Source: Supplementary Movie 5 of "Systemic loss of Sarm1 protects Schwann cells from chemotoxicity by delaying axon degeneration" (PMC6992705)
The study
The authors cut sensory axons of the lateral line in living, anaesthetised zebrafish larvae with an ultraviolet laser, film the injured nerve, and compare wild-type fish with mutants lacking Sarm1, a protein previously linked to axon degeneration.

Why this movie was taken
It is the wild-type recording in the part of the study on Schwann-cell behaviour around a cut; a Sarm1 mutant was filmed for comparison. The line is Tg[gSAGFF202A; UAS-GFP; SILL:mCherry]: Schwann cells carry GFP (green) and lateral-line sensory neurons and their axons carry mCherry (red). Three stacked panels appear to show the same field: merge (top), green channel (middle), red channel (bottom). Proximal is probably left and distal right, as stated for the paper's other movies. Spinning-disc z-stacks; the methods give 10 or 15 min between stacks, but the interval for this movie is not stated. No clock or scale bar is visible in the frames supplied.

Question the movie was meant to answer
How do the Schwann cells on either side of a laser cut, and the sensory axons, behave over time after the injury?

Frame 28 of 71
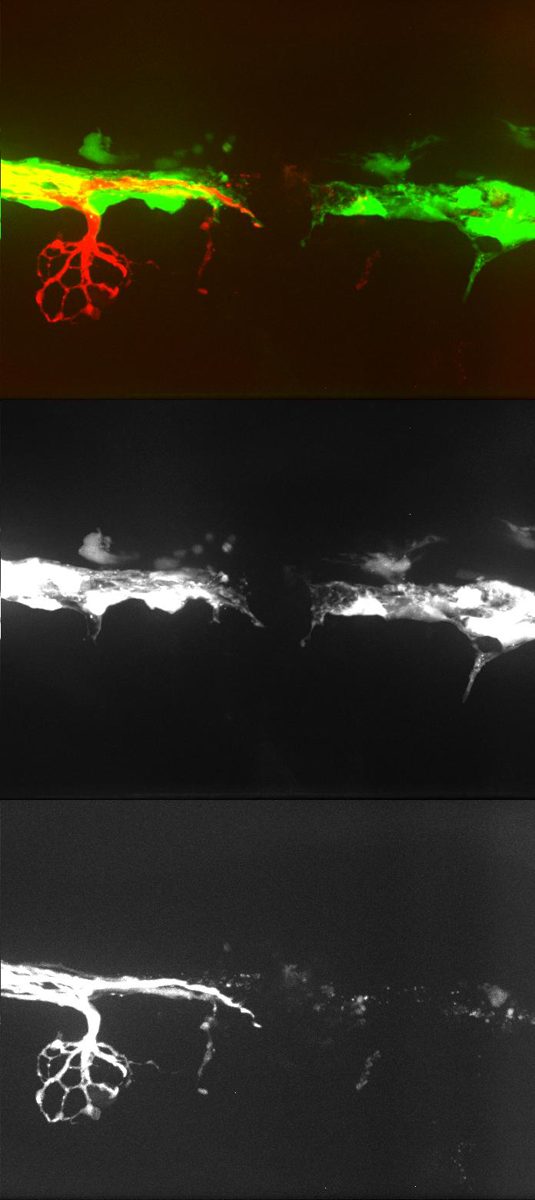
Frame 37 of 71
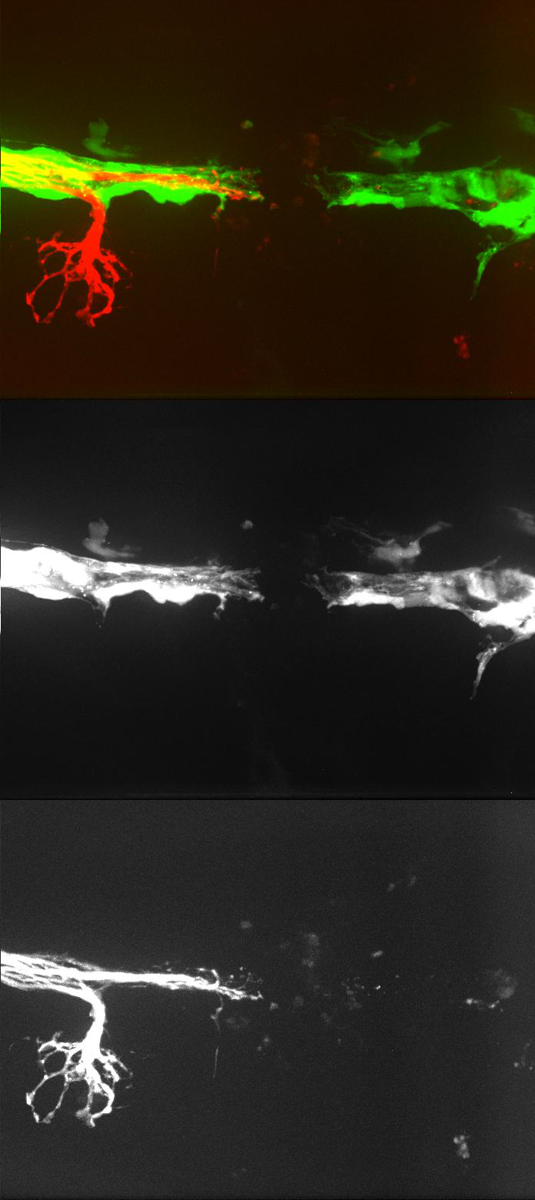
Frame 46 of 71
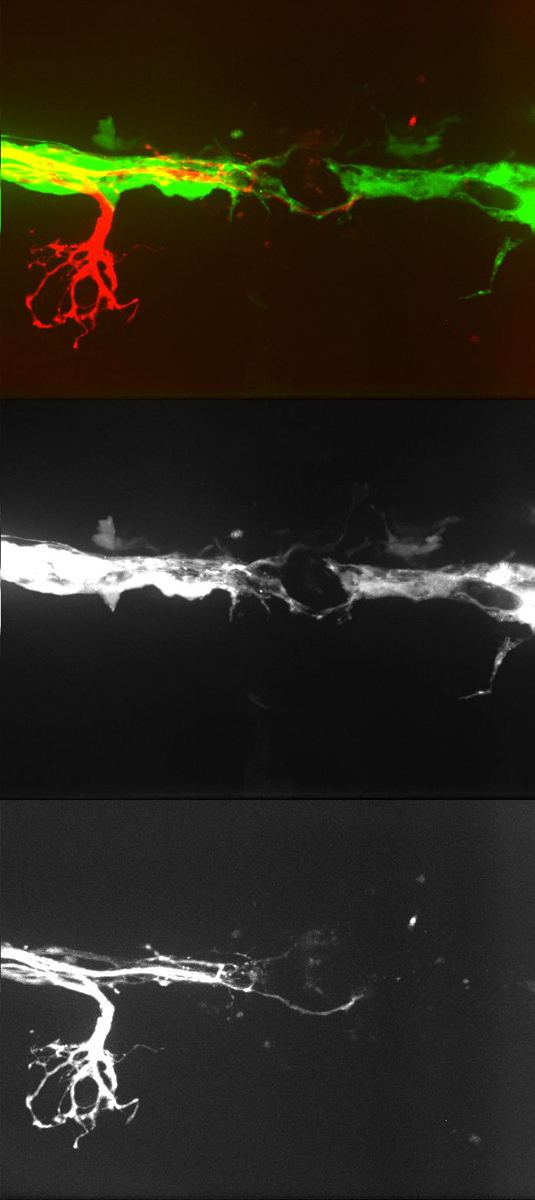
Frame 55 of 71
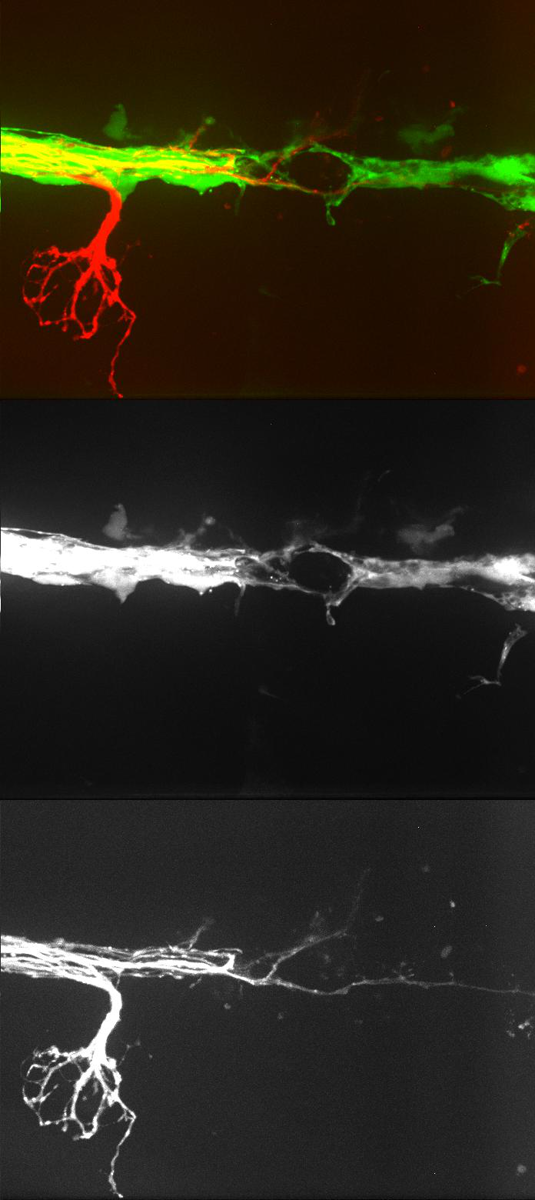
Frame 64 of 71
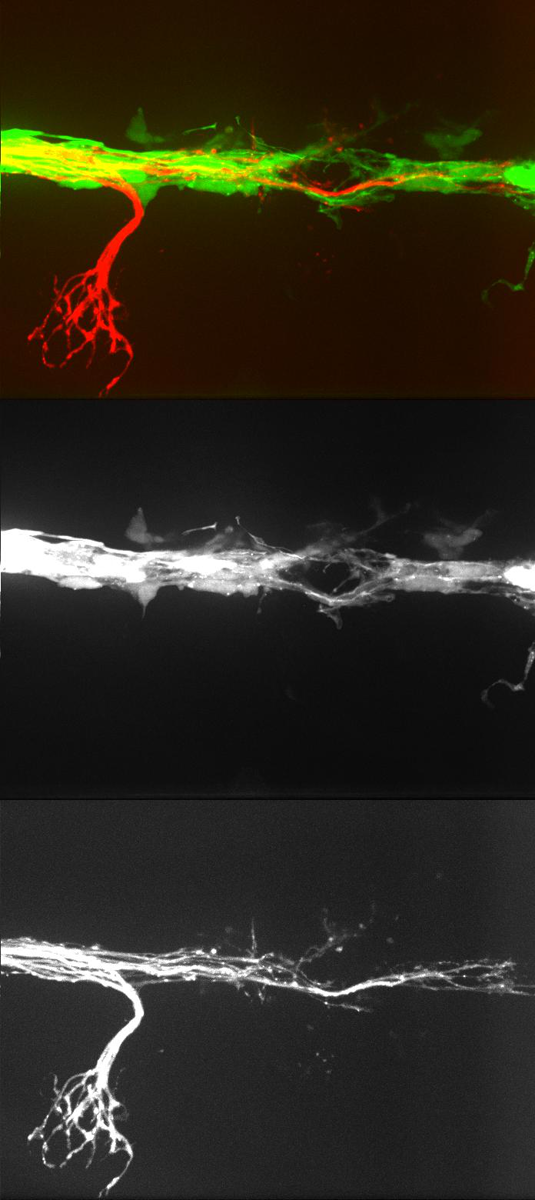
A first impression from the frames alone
The long axon stall ends within about one frame of apparent glial bridge closure. Seen: axon tips make no net advance from about frame 29 to frame 43. A thin GFP-positive process descends from the proximal sheath from frame 39 and appears to meet the distal cells by frame 43. A fine mCherry fibre is then on it by frames 44-45 and at the distal sheath by frames 46-47. Axon sprouts at the base of the glial process had pulled back just before. Inference: continuity of the track, or a signal passed from distal to proximal glia on contact, may release growth. Glial presence alone would not be enough, because the proximal glia already surrounded the stalled tips. A very thin or dim pioneer could still have led.

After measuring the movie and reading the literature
Axons cross once glial cells bridge the cut
In one cut zebrafish nerve, axons that had paused at the wound grew across within one or two movie frames of a thin Schwann-cell process joining the two sides, a pattern the source paper shows and an earlier paper with the same fish lines reported in 2015.

Two limits come first. This is one bridge in one wild-type fish, and nobody cut the glial process, so the movie can show order but not cause.

What is seen: the severed axons hover at the wound edge from about frame 29 to 38. In frame 39 a thin Schwann-cell process grows from the proximal side along the lower rim. It falls short of the distal Schwann cells in frame 42 and joins them by 43. In frame 44 a red fibre lies along most of it; in 45 it is at the distal sheath, and it then continues to the edge of the image by frame 53. The first reader's timing is right.

Did a dim axon lead? Beyond x~305, red is essentially at noise in frames 42-43, while the same measure finds the fibre in 44. Weak patches nearer the stump are close to the detection limit, so a faint sprout on the first part of the process cannot be excluded.

Three results count against a release signal. Axon sprouts already probed the base of the unjoined process in frames 40-41, then retracted. A second sprout on the upper side crept forward before the upper rim closed at frame 48. And in the Sarm1-mutant movie an axon crosses with no glial process detectable beneath it: median green excess was between -2.4 and 0.1 in 12 of 12 frames, where the wild-type bridge gives 5.6 to 59. The mutant has a brighter green background and a different genotype, and the trace slipped in a few frames, so this shows only that a visible bridge was not needed in that fish.

The simplest reading is that axons explore any glial process and succeed on one anchored at both ends. That is inference, about 60% likely for this fish; coincidence of two awakening processes remains a serious rival.

The result is not new. Supplementary Fig. 3 shows this nerve, and its legend describes glial extension, axon retraction as the extensions meet, then robust axon growth along them. The 2015 paper using the same labels states that axons stalled when bridging was delayed and resumed only on contact with distal Schwann cells (PMC4457030). Only the frame count is added here. A distal-to-proximal glial signal is untested and has no specific support.

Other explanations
1. Coincidence or shared clock: axons and glia both become active at about this time. For: lower and upper sprouts start at frames 40-41, before contact. Against: the close timing of closure and long extension. About 30%; may act alongside.
2. Substrate only: process length or stiffness suffices, with no signal. For: probing before contact; the paper suggests the lower extension is stabilised. Not separable here from the favoured reading, of which it is the likeliest form.
3. A dim pioneer led the glia. Against: noise-level red beyond x~305 in frames 42-43. For: weak red at x 272-300. About 10%.
4. Continuous glia are strictly required. Against: in Movie 6, along the crossing fibre between x 284 and 334, median GFP excess is -2.4 to 0.1 in 12 of 12 frames measured (13-30), while the same measure on the wild-type bridge gives 5.6-59 in frames 44-48. Limits: different genotype, higher green background (about 90 against 20), and the trace slipped off the fibre in some frames (red minimum below 0 in 15, 24, 28).

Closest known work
PMC4457030 (passages read): same laser injury and same labels. Axons crossed 'as soon as the glial gap was bridged'; when bridging was delayed, 'regrowing axons stalled, and only resumed growth upon physical contact with the distal Schwann cells'; growth cones and glial processes alternately lead and lag. Same finding. Left as new: only the frame timing in this fish. It does not propose a glia-to-glia relay.
PMC4214607 (passages read): electroablated lateral line; proximal glia extended only after pioneer axons, the opposite order.
PMC6008306 (passages read): motor pioneers cross first and followers stall in lrp4 mutants; a different stall.
PMC6914761 (search abstract only): mouse sciatic nerve bridge.

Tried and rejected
Automatic tip tracking follows the upper sprout in frames 41-43 and breaks on the thin fibre at 49-52; checked by eye. A one-sided background gave red 2.2-4.5 at x 275-303 in 42-43; the two-sided version is patchy. The first Movie 6 column-wise trace often hit debris, not the fibre, and is replaced by the path trace with a positive control. Drift, duplicate frames and bleed-through were tested and rejected. Of four searches, none gave a closer match than the 2015 paper.

